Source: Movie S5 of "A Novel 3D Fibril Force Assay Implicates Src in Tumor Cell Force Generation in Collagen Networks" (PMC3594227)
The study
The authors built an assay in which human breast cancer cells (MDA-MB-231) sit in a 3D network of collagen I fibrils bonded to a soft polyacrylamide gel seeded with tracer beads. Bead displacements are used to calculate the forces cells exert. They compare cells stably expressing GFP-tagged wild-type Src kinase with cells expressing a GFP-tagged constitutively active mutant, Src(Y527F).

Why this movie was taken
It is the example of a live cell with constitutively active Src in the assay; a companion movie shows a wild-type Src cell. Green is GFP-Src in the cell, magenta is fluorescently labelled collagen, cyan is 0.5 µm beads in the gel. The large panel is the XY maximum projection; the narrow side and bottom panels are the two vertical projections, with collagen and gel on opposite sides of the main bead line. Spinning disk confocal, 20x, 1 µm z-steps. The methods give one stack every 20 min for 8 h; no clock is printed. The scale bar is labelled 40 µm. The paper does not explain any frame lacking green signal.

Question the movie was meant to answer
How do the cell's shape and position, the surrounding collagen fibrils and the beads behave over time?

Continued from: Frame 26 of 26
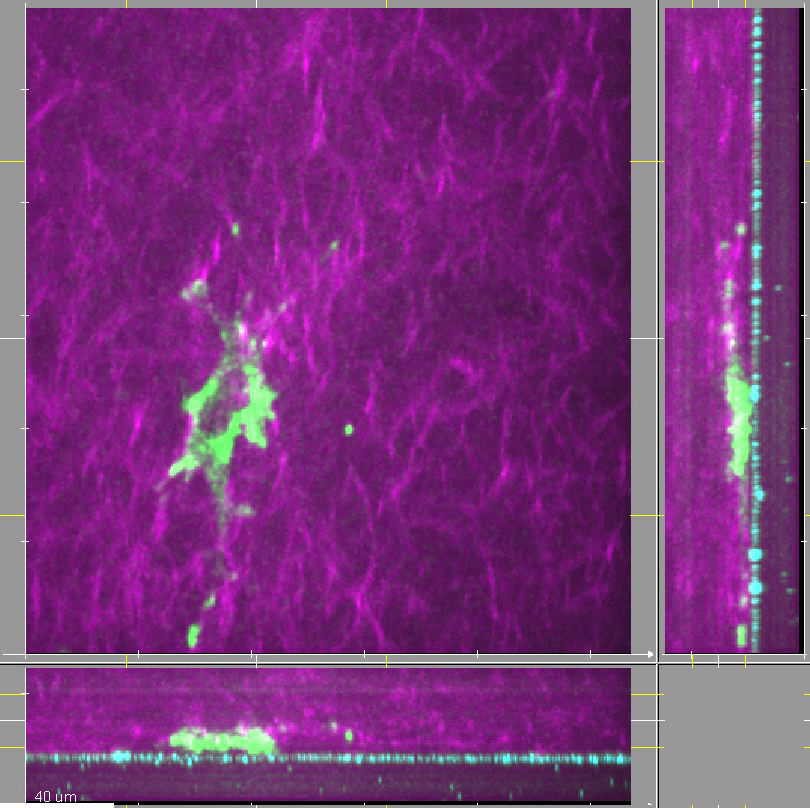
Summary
A GFP-Src(Y527F) breast cancer cell sits in a collagen network just above the soft gel. Integrin and actomyosin pulling should pass through the anchored fibrils and displace the beads. Times assume 20 min per frame, with frame 2 as zero; frame 1 shows no cell and is probably a force reference.

At 0–20 min the cell is already branched and holds beads beyond both ends up to about 1 µm inward. By 100 min it withdraws upper arms and extends a lower foot about 33 µm; beads ahead of the foot are pulled back about 1.5 µm, then released as it passes. Between 140 and 200 min new upper arms advance while the foot slips back. From 240 min the gel-level flank draws nearby beads in by 2–3 µm. The loss of signal at 300 min is an imaging change: the beads stay displaced and the cell is bright again at 320 min. By 400 min both ends have reached out and this pull has eased. By 480 min the longest upper arm is gone, cytoplasm fills a spiky lobe on the other flank, and beads there are pulled in by over 2 µm. The nuclear region barely moves throughout.

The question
Shape is clear: protrusions grow, branch, thin and withdraw within 20–60 min, often at opposite ends in turn (frames 7, 12, 18, 26). Position is fairly clear: there is little net migration, although the body, tilted upward in frame 7, lies flatter beside the gel by frame 26. Most fibrils keep their neighbours, but those around the cell are drawn in by roughly 0.5–1 µm over the series. The bead layer stays flat in depth, yet beads slide within it toward the cell in local patches, so the cell clearly pulls. The paper's force map of the same cell (Movie S7), which starts with the cell of frame 2, shows the same shift from the two ends to beside the body. Src's effect cannot be judged from one cell of each kind: the wild-type cell of Movie S4 is more compact, and beads near it also move by about a micrometre.

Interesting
First, the strongest pulls come from lobes lying on the gel beside the nearly stationary body (frames 14–21 and 25–26), not from the long arms. Depth may decide this, because arms high in the collagen are poorly coupled to the gel, so their force may be underestimated. Confidence is high for where the beads move, low for the cause. Tracking fibrils in depth, with paxillin and myosin labels, would test it.

Second, protrusion tips stay put while their shafts empty, and some later show links or refill (lower arm, frames 16–26). Thin tethers may preserve adhesions as footholds. I am fairly confident for the lower arm, less for the upper tips. A membrane dye with paxillin imaging, plus photobleaching or cutting the shaft, would test continuity.

Third, new arms return to earlier routes, and a dense collagen patch lies at the base of the upper arms. Fibril alignment guides protrusions in other 3D collagen work (PMC4589685), but the cell may also make its own tracks. The patch is present in frame 1, yet near the cell frame 1 resembles the late frames more than the early ones, while distant regions show no such trend. Frame 1 was therefore probably taken after the cell was removed, and it cannot show that the patch was there first. It suggests instead that the collagen kept some of the cell's rearrangement, as reported for MDA-MB-231 cells after their force is switched off (PMC5635002). Confidence is moderate. Imaging the matrix before seeding, and with myosin or protease inhibited, would separate guidance from remodelling.

